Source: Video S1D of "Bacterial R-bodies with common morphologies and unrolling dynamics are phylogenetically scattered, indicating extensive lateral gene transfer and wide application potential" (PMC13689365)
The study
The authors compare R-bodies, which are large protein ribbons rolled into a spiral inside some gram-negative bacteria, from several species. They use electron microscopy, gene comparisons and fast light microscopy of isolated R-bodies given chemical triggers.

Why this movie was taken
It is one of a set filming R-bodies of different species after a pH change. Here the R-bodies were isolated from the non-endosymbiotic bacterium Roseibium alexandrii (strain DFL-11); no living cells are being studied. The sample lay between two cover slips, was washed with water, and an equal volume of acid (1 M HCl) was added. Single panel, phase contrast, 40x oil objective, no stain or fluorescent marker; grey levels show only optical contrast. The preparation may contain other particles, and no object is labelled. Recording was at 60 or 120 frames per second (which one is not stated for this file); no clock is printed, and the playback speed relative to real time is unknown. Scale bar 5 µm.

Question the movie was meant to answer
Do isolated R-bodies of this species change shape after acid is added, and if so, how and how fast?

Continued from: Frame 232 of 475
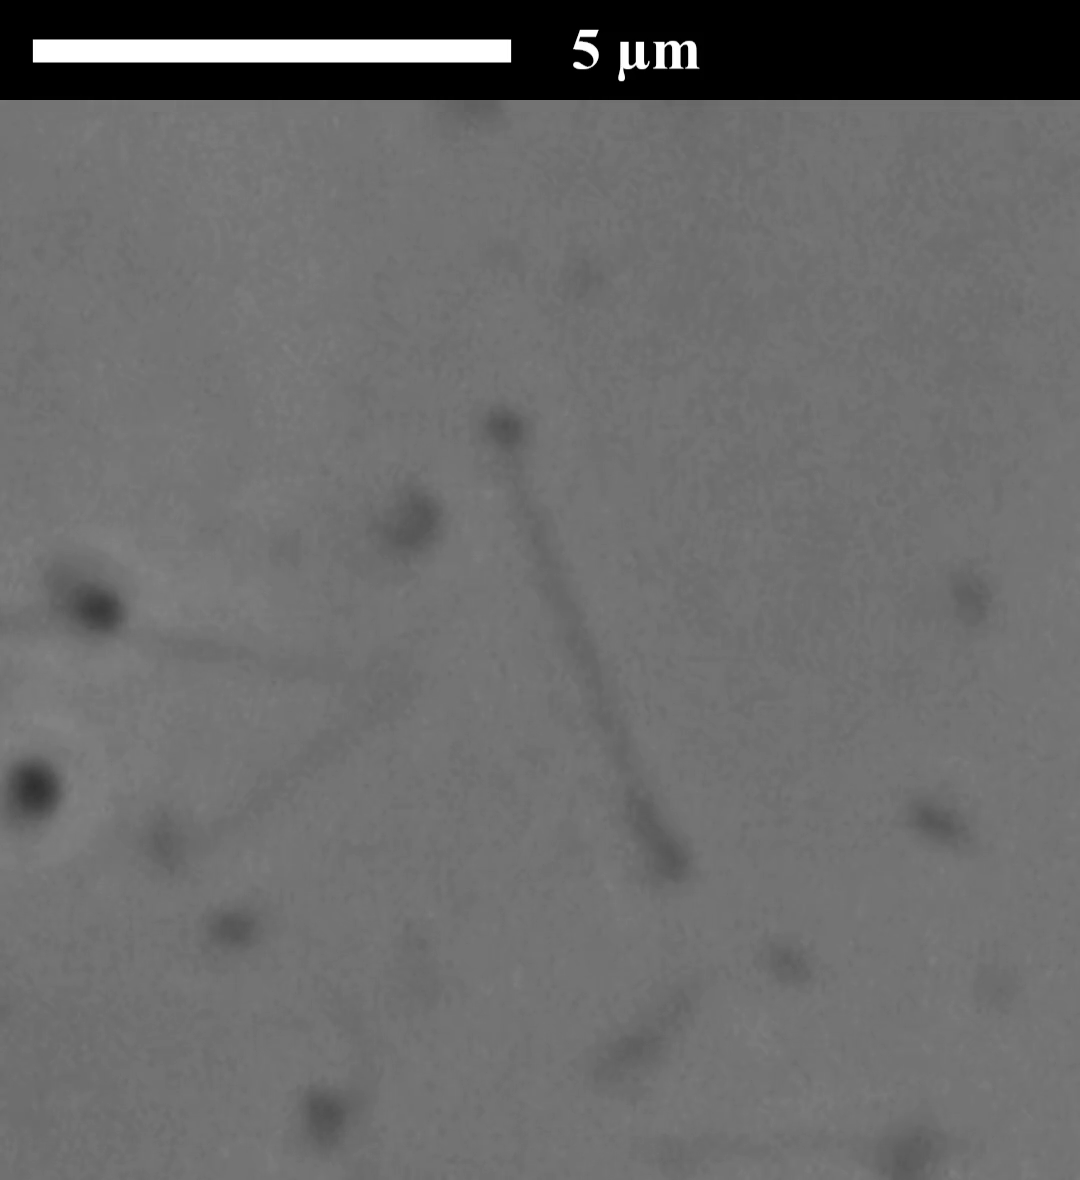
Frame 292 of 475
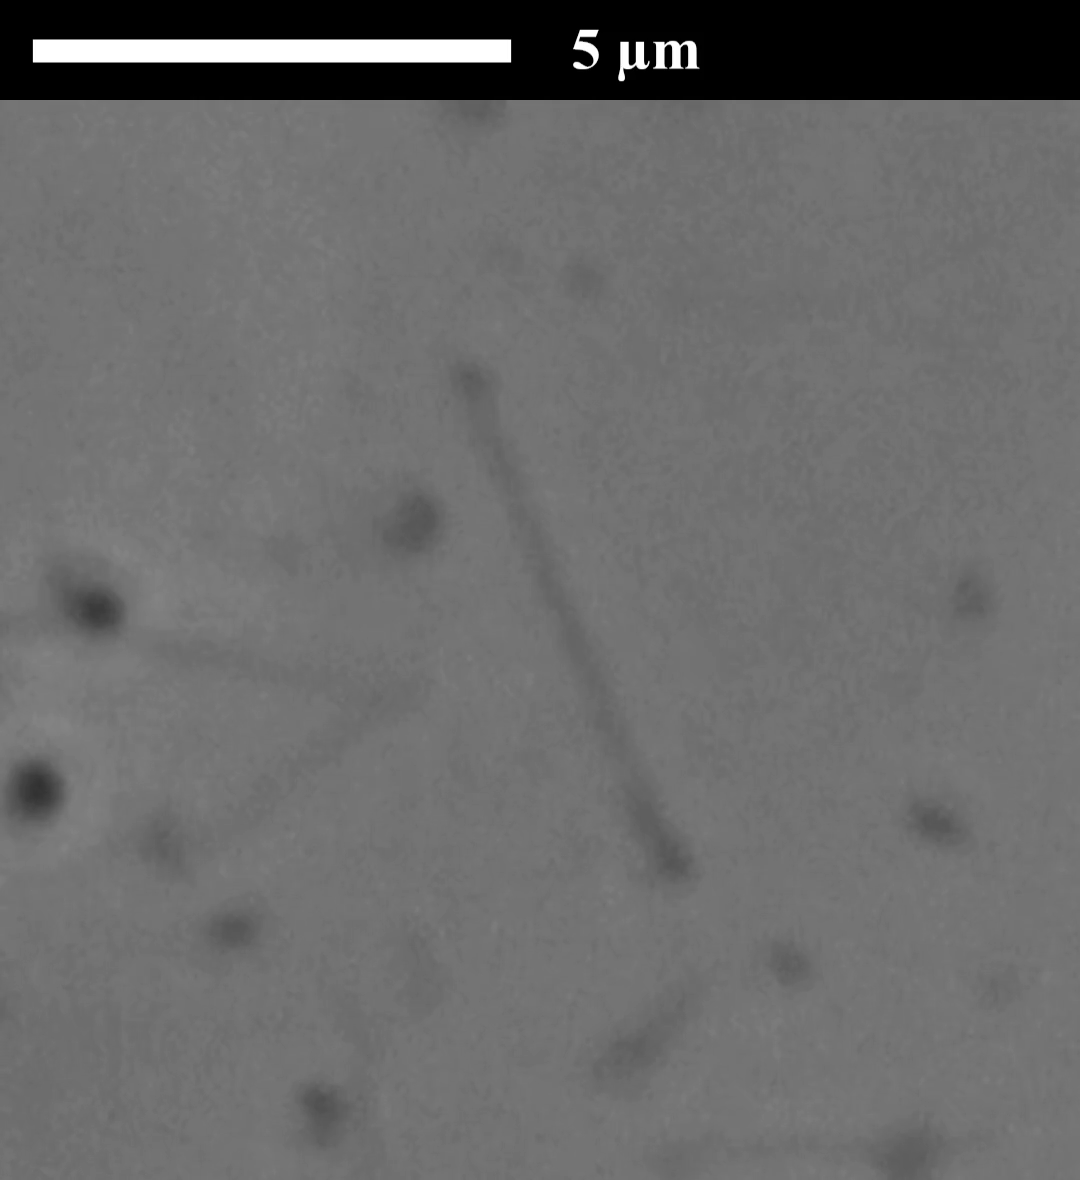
The probable R-body is drawing down what looks like the last of its coiled ribbon, now by slow creep broken by small steps rather than by a large jump. It lengthens from about 5.3 to 5.9 µm, with 0.2 µm or less gained in the first half of the interval and most of the rest in the last dozen or so frames, including steps of roughly 0.1-0.2 µm. The foot again stays anchored while the head advances, loses density and shrinks to a pale tip little wider than the tube. That supports feeding from a reserve in the head, although the tip may also be tilting out of focus. The late steps could mean that further short parts of the Reb lattice switched or that a contact at the head gave way; the movie cannot separate these. The head also sways slightly, so the tube remains flexible.

The slow unroller and the left-hand thread add perhaps 0.1-0.2 µm and still meet or cross at their tips. Both dense bodies at the left stay compact, so if they are R-bodies, they have still not triggered.

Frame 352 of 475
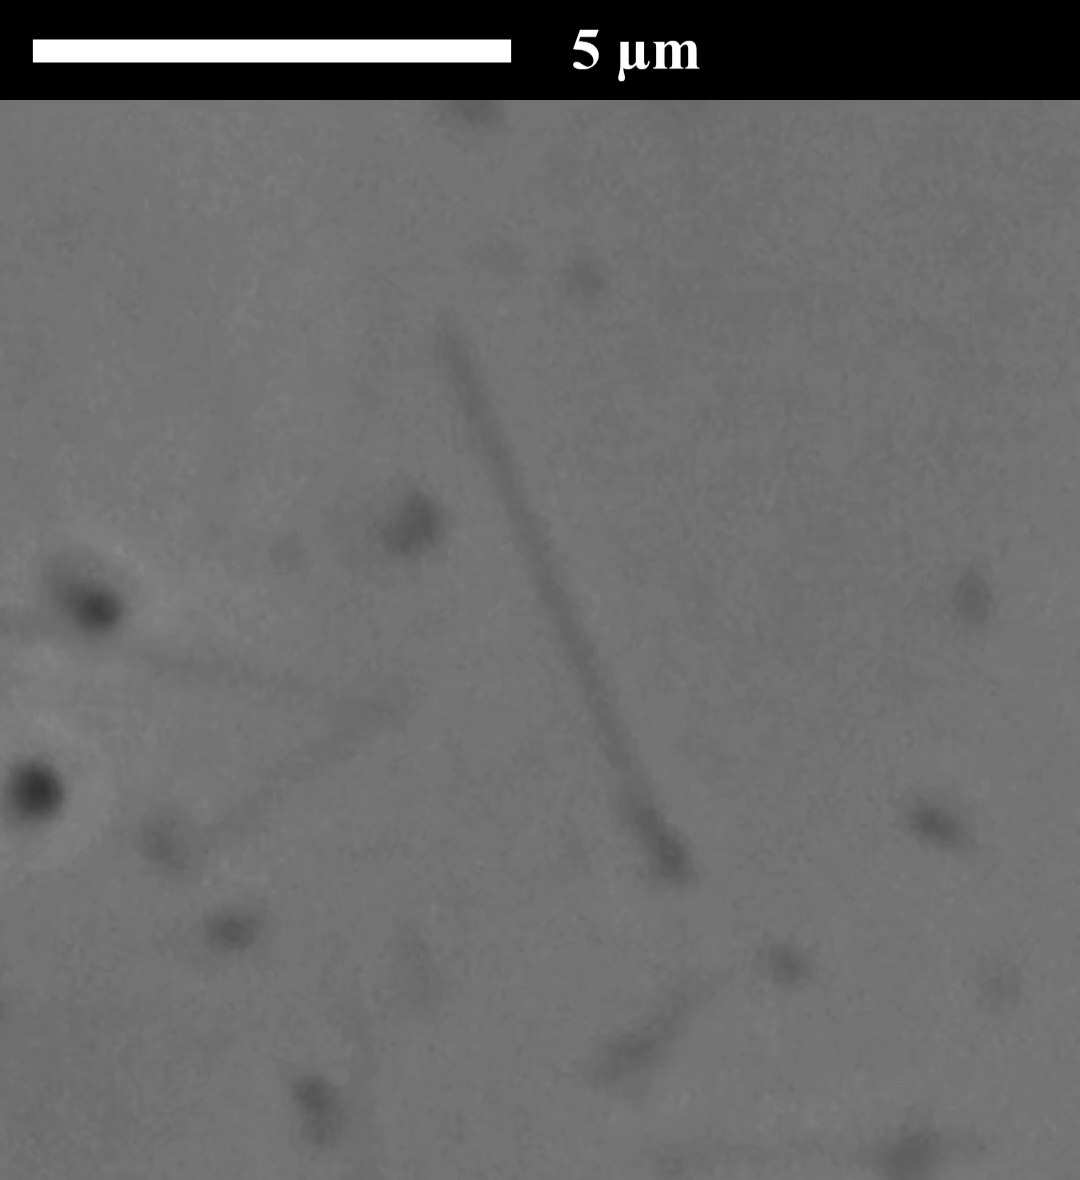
The probable R-body seems to finish paying out its ribbon. It lengthens from about 5.9 to 6.3 µm in a smooth creep over roughly the first 30-40 frames, then holds its length for the last 20 or so. The small head at its advancing end disappears during that creep, leaving a plain tip no wider than the tube. Losing the head and stopping growth together fits a coiled reserve that has run out, though a tip tilting out of focus could also hide a remnant, and earlier stalls were followed by new bursts. The foot stays anchored and denser than the tube, so it may hold ribbon that has not switched, or other material stuck to that end.

The remaining body in the lower cluster now turns from a nearly round spot into a short rod, growing by about a quarter in length while it narrows a little and pales. That could be slow opening, or a body tilting onto its side. The slow unroller and the left-hand thread gain no clear length, and their tips still meet or cross. The two dense bodies at the left remain compact.

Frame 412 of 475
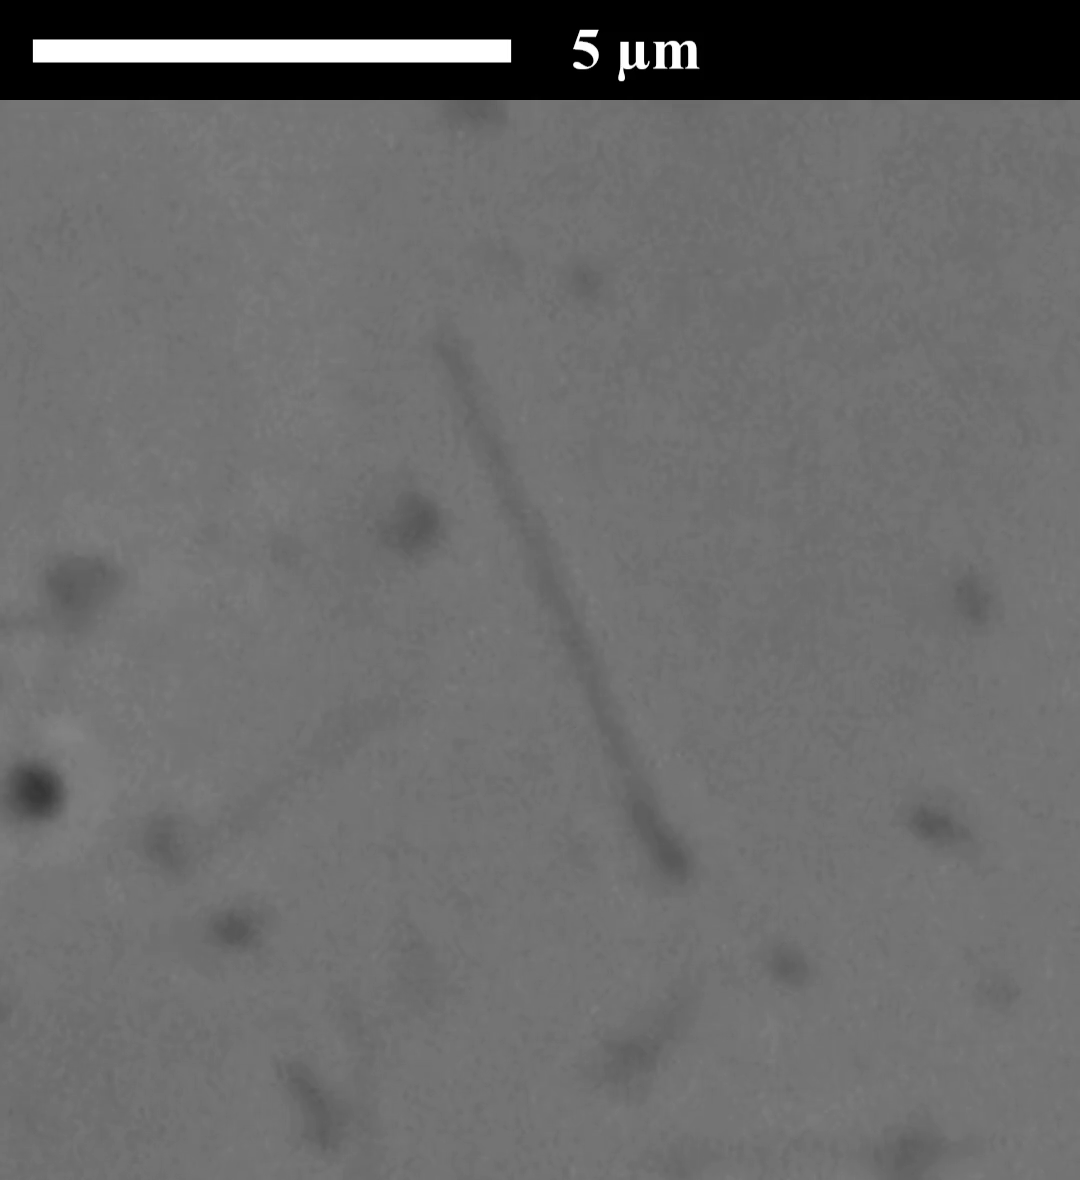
One of the two dense left-hand bodies that had stayed compact now changes abruptly, probably a delayed R-body release. The left-hand thread goes first: in one frame interval its whole length beyond this body disappears from view, while a faint stub persists at the field edge. The body's dark core is just beginning to pale in that frame and is gone within about two more (25-50 ms for the whole event if each movie frame is one exposure), leaving the broad, pale material that lay beside it. Afterwards only a very faint, short trace leads from the pale material toward the other dense body, and no long new tube is visible, so escape from focus remains possible. The near-simultaneous loss suggests that thread and body were linked or in contact, so that one pulled or knocked the other; which moved first in the biological sense cannot be told. The slow unroller's tip barely moves, so it probably only crossed the thread or touched it loosely.

The long probable R-body holds at about 6.3 µm throughout, with its foot still dense, strengthening the view that its usable ribbon is spent. The body in the lower cluster keeps lengthening and paling slowly, by opening or tilting. The other dense left-hand body remains compact.

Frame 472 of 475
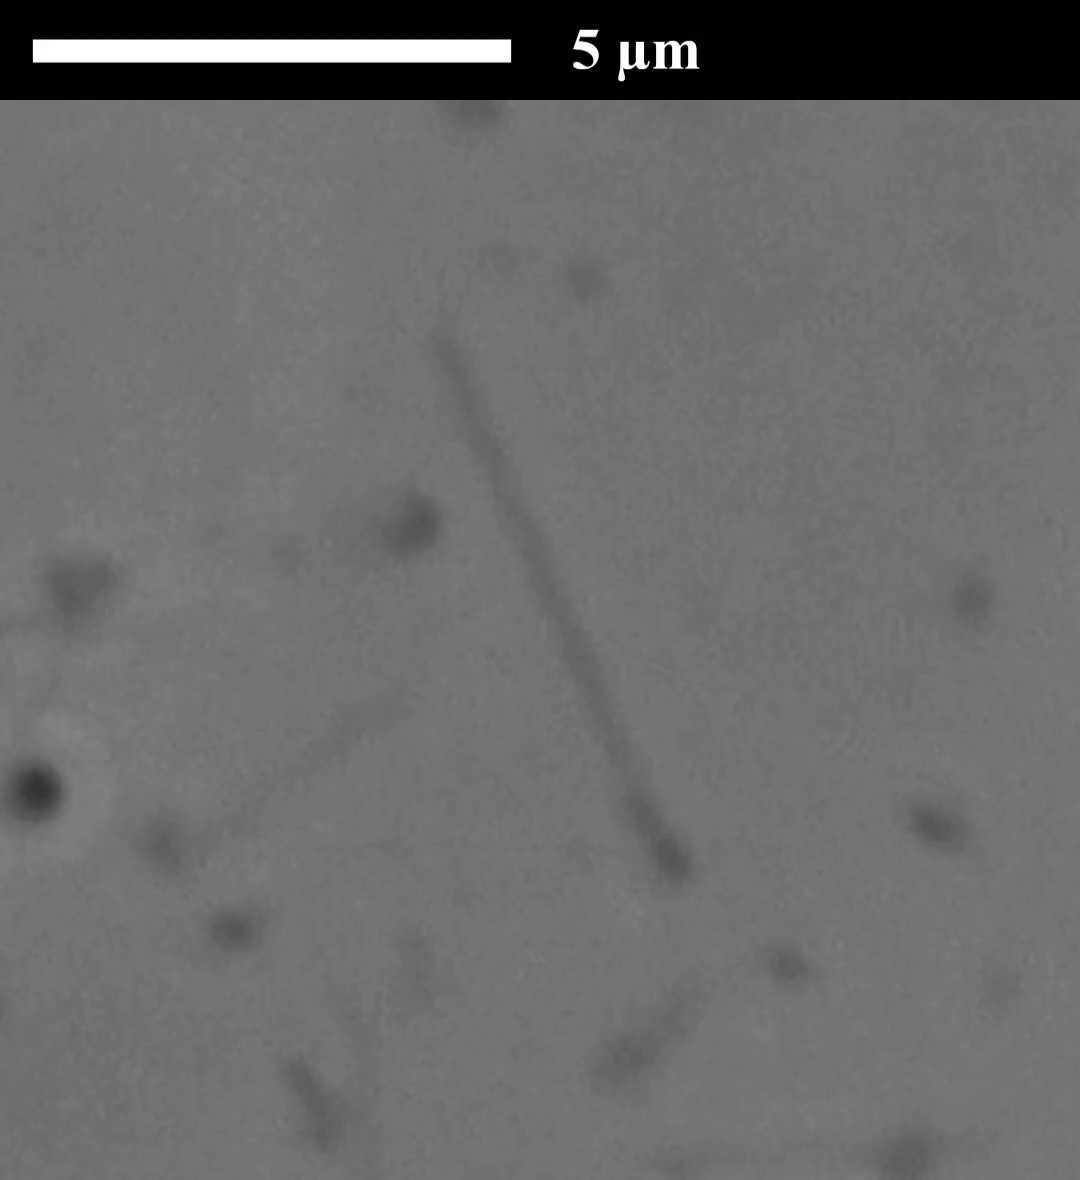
The opened R-bodies have settled into a stable extended state, with no new release or recoil. The long probable R-body stays at about 6.3 µm, as it has for roughly 140 frames (about 1.2-2.3 s if each movie frame is one exposure). This is longer than its earlier stalls, so its usable ribbon is probably spent. Because it does not shorten while presumably still in acid, the extended Reb lattice appears to be the favoured form there. Some R-bodies from other bacteria recoil when the pH is raised (PMC3583457), but this movie does not test that.

The foot remains denser than the tube, and the slow unroller keeps its length and faint bridge. The body in the lower cluster has stopped changing and stays a short, pale rod. The remaining dense left-hand body is still compact, so it is either an unresponsive R-body or, perhaps more likely by now, a different particle.

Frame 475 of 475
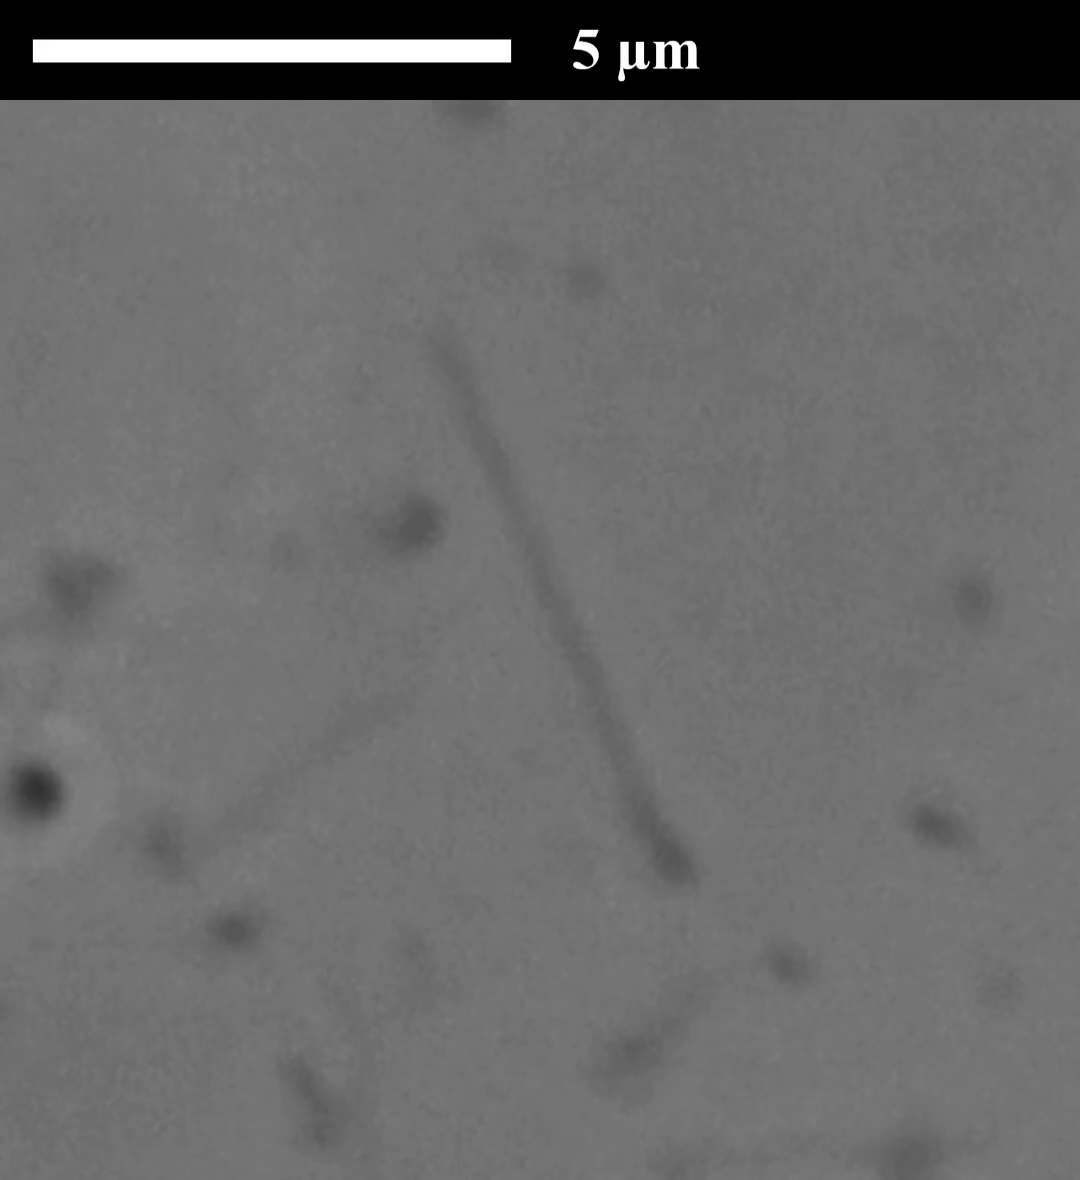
The R-bodies do not visibly change over these last three frames. The long probable R-body stays at about 6.3 µm with its denser foot in place, the slow unroller keeps its faint bridge, and the dense left-hand body remains compact. The first burst needed only one frame interval, so even this brief stretch could have caught another release, but none occurred.

Taken together, the movie supports extension of isolated *R. alexandrii* R-bodies after acid is added, without any living cell to power it. The clearest one jumped to about 2.6 µm almost at once, then took roughly 200 frames (about 1.7–3.3 s if each movie frame is one exposure) of bursts, stalls and creep to finish. Uneven acid arrival, sectional switching of the Reb lattice or surface friction could explain this pacing. Without a no-acid control here, acid remains the probable trigger rather than a proven one.

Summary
R-bodies are ribbons of Reb proteins wound into a coil. A conformational switch in the lattice is thought to drive the coil into a tube without ATP. With the cells removed here, movement must come from the ribbon and its contacts. At frame 1 the candidates are compact, the densest about 0.5-0.6 µm across.

From early on one row unrolls by creep and small steps, reaching about 3.4 µm by frame 232. Sudden events begin in the first sixty frames: a two-lobed body near a corner turns diffuse and a knob appears beyond it (frame 44), then the whole object is displaced (86) and a thread becomes visible beside it. Two bodies in the lower cluster give way to a thin curved thread (97-98). One of the left pair opens within one frame interval (102), as the row swings beside it. The large dense body jumps to about 2.6 µm between frames 140 and 141 (8-17 ms if each movie frame is one exposure). It then extends in bursts, stalls and creep to 4.1 µm (frame 151), 5.3 µm (232) and 6.3 µm (about 330), while its head loses density and disappears and its foot stays put. The tube then holds its length to frame 475. At frames 353-355 the left-hand thread disappears and a neighbouring body loses its core, while one dense body never changes.

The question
Partly answered. Probable R-bodies do change shape, from compact coils into long tubes or threads. The clearest goes from a dense body about 0.6 µm across, as it appears through the microscope, to 6.3 µm, as frames 140, 141, 172, 232 and 352 show. The speed is mixed: single bursts of 0.8-1.7 µm take one or two frame intervals, but full extension takes roughly 200 frames (about 1.7-3.3 s under the same assumption), and another body mostly creeps. Frames 352-475 show no recoil.

The identification is supported by the acid movies of two other species in the set, where dense bodies also become thin tubes: in *Caedimonas varicaedens* by steps with a dense, shrinking head, in *Pseudomonas chlororaphis* almost completely within one or two frame intervals. The cause is less certain. Acid arrival is not visible, this file has no water-only control, and the objects are unlabelled. The frame rate and playback speed are also unresolved, so absolute times remain conditional.

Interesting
1. The clearest R-body extends in steps separated by stalls. Its lattice may switch in sections, or surface friction may hold it. I am confident of the steps but not the cause. Filming at a known high frame rate on sticky and non-stick surfaces, with controlled acid flow, would separate these.

2. Extension looks one-ended: the head loses density in step with the bursts as the tube grows, while the foot stays dense. The coil may have a built-in polarity, or the foot may simply be stuck to glass or other material. R-bodies of different *Caedibacter* strains unroll from the outside or telescope from the inside (PMC3583457), so the mode here is open. I am moderately sure of the head as the reserve. Marking one end, or freezing half-extended R-bodies for electron microscopy, would test it.

3. Neighbours respond at very different times and speeds, and one dense body never does. Acid exposure, assembly or Reb composition could differ, or that body may not be an R-body; the coils of this strain are only 0.18-0.24 µm in diameter by electron microscopy (PMC3764935), so the dense bodies might also be small clumps. Some neighbours change in the same or the next frame, so one release may disturb another. The variation is clear, its source is not. A pH dye during filming, followed by electron microscopy of the same objects, would help.

